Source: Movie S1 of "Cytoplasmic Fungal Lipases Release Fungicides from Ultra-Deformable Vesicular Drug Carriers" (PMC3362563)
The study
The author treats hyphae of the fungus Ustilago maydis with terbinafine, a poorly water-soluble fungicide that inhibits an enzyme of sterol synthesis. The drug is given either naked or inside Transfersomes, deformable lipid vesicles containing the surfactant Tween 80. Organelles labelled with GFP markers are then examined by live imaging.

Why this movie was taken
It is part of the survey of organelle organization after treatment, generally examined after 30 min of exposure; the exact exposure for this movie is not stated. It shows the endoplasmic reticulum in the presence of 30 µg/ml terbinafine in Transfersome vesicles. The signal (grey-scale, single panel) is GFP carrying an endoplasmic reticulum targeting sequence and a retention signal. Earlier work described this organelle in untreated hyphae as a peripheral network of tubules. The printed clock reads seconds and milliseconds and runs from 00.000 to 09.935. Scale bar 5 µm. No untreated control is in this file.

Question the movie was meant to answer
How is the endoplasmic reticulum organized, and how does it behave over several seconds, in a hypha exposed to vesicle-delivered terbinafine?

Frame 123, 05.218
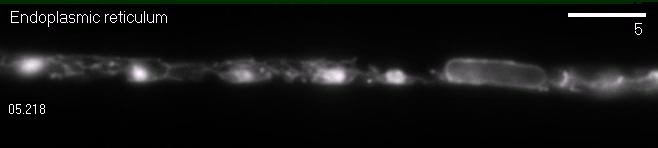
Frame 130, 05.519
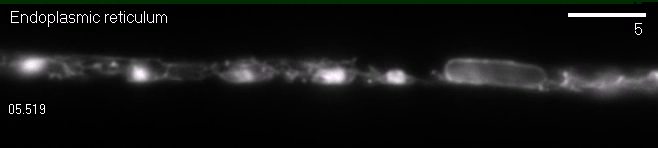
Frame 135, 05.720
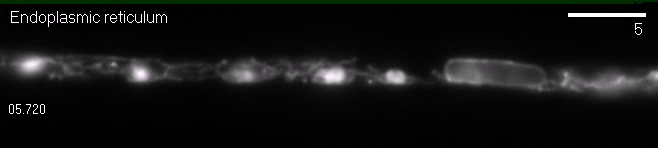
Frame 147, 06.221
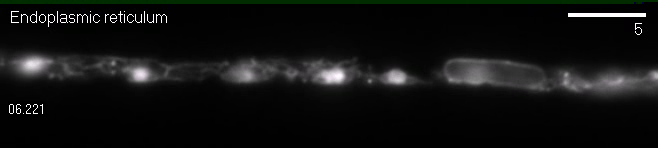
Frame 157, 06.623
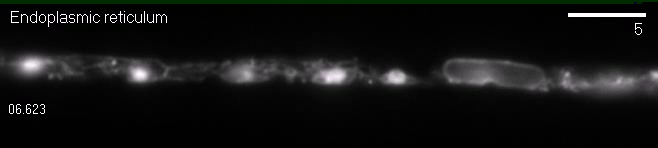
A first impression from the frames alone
A diffuse patch of ER marker appears at one end of the nucleus and travels along it before the envelope dents. Seen: the nuclear outline is filled fairly evenly early on. From about 05.1–05.5 the end facing the compact bodies brightens, and the bright zone then shifts toward mid-nucleus by 06.2–06.6, roughly 1–2 µm in about a second. It arrives beside the site where the lower envelope dents at 06.2–06.6, then spreads and dims. The notes describe its retreat and the dent, but not the whole passage as one event. Known: lumenal ER GFP should be excluded from nucleoplasm, so the patch is most likely above or below the nucleus or in the envelope itself. Inference: an organelle or ER sheet squeezing between the nucleus and the cell wall could carry membrane with it and press in the elastic envelope as it passes. The speed would be compatible with motor-driven transport. A rolling or tilting nucleus could give the same picture.

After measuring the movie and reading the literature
ER membrane appears to slide along a nucleus
In one nucleus of one drug-treated fungal filament, a clump of endoplasmic reticulum lying beside the nucleus appears to slide onto it and move about 3 µm along it at up to about 1 µm per second, while a shallow notch in the nuclear outline deepens and shifts as the clump passes.

This is 1 event in 1 nucleus of 1 treated hypha. The tests that would settle it (z-stacks, a separate envelope or organelle label, microtubule removal, an untreated ER movie) are not available, so cause, mechanism and any drug effect are untested.

The ER marker outlines the nucleus because the envelope is part of the ER. The first reader saw a diffuse bright zone enter at one end and move inward. That is real. In a kymograph of the nuclear interior it is a single diagonal, with a peak about ten times the earlier variation. It moves at about 1 µm/s between 5.1 and 6.7 s, slows to about 0.4 µm/s and disperses near 9 s. The left end darkens as the middle brightens, so signal shifts along the nucleus.

The diagonal begins outside the nucleus. A kinked ER structure in the neck creeps to the pole over the first 4–5 s, then the neck empties as the nucleus gains signal. With a boundary that follows the pole, the neck loses 12.3 and the nucleus gains 17.8 units, r = -0.965; none of 462 overlapping window pairs elsewhere was as strong, though the lowest, -0.947, came near. The simplest reading is ER sliding off the neck and over the nucleus. The accounts do not close: a third of the gain has no source in the neck, and the neck later regains twice what the nucleus loses.

Rotation or refocusing fits poorly: rim sharpness is steady, and a mark on the upper envelope drifts slowly the other way. Movement of marker within the envelope remains possible, because one focal plane cannot separate the envelope from ER pressed against it.

The claim that the patch pushes the dent is weaker than it looked. The notch is the deepest in the movie (0.17 µm, against at most 0.14 elsewhere), but it stood faintly before the patch peak arrived, did not move while the front passed it, and only then shifted forward at about 0.8 µm/s. It lies below optical resolution, and other ripples travel along the same rim. A hidden organelle as driver is neither seen nor excluded.

The paper uses this movie only to illustrate globular ER. The nearest paper I opened, PMC4895713, treats other organelles in the same fungus. Two papers on ER motility in this species could not be opened, so novelty is not established. The next test is fast z-stacks with a separate envelope marker, with and without microtubules.

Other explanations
1) Rolling, tilting or refocusing of the nucleus, about 8–10%. For: diffuse patch; the left pole shifts about 2–3 px. Against: steady rim sharpness; the upper-rim mark moves opposite and about six times slower; rolling moves features across, not along, the axis; the neck empties at the same time, also when the boundary follows the pole.
2) Redistribution of lumenal marker or local swelling within the envelope, not ER sliding over it, about 15%. For: the lower rim itself brightens and bulges; ER and envelope lumens are continuous. Against: free diffusion would hardly hold a compact patch on a steady course for 3 s (inference).
3) Unlabelled organelle squeezing past, carrying ER and pressing the dent (first reader), about 20% as driver. For: the notch deepens and shifts as the patch passes. Against: no object or shadow seen; the notch was present first and did not move while the front passed. Untestable without a second label.
4) Notch partly an optical effect of an added bright layer, about 35% for the notch only. For: below optical resolution. Against: measured by steepest slope, not threshold; frames 154–159 show the rim bending inward; deeper than the 0.07–0.14 µm found outside the event.
5) Bleaching, flicker, saturation, repeated frames: excluded as sole cause.

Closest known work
NEAREST OPENED: PMC4895713, organelle mixing in U. maydis by endosome traffic on microtubules. Same: fungus and intracellular organelle motion. Differs: peroxisomes and lipid droplets; no ER moving over a nucleus in the passages read. Left as new: 1 recorded passage of an ER mass from neck onto and along the nucleus.
Also opened: PMC6478680, Lem2 as barrier to membrane flow between envelope and other membranes in fission yeast; same: membrane exchange with the envelope; differs: nuclear size in mutants, not a patch moving in seconds. PMC4148197, review of endosome motility; no such event in the passages read.
Not openable: Wedlich-Söldner 2002, dynein and ER motility in U. maydis (PMC99612; known from memory, a lead only) and Guimaraes 2015, ER hitch-hiking on endosomes (PMC4674278; title seen in PMC4895713's references). Either could contain this event, so novelty is not established.
Abstracts only: PMC7264229, PMC11239909, envelope–ER boundary and junctions.
Searches in checks returned no matching event.

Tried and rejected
Threshold edge tracing mixed brightness with position, so the notch was remeasured by steepest slope. The 4.8–6.7 s peak fit failed (r 0.13) because the brightest point jumped from a second faint patch near 33 µm; the fit from 5.1 s is used. Focus change, rigid drift, saturation, flicker and frame repetition rejected as sole causes. Right-hand neck rejected as source: flat at about 103–106 over 3–7 s. A fixed neck boundary could have been fooled by pole movement; a moving boundary gave the same result. Rejected after the last test: my earlier statement that the notch simply rides on the patch's leading edge; the front passes a standing notch first. Also rejected: that ripples occur only with the patch; others run leftward at about 0.8–2.5 s and 7.2–8.3 s. Other movies give no control.

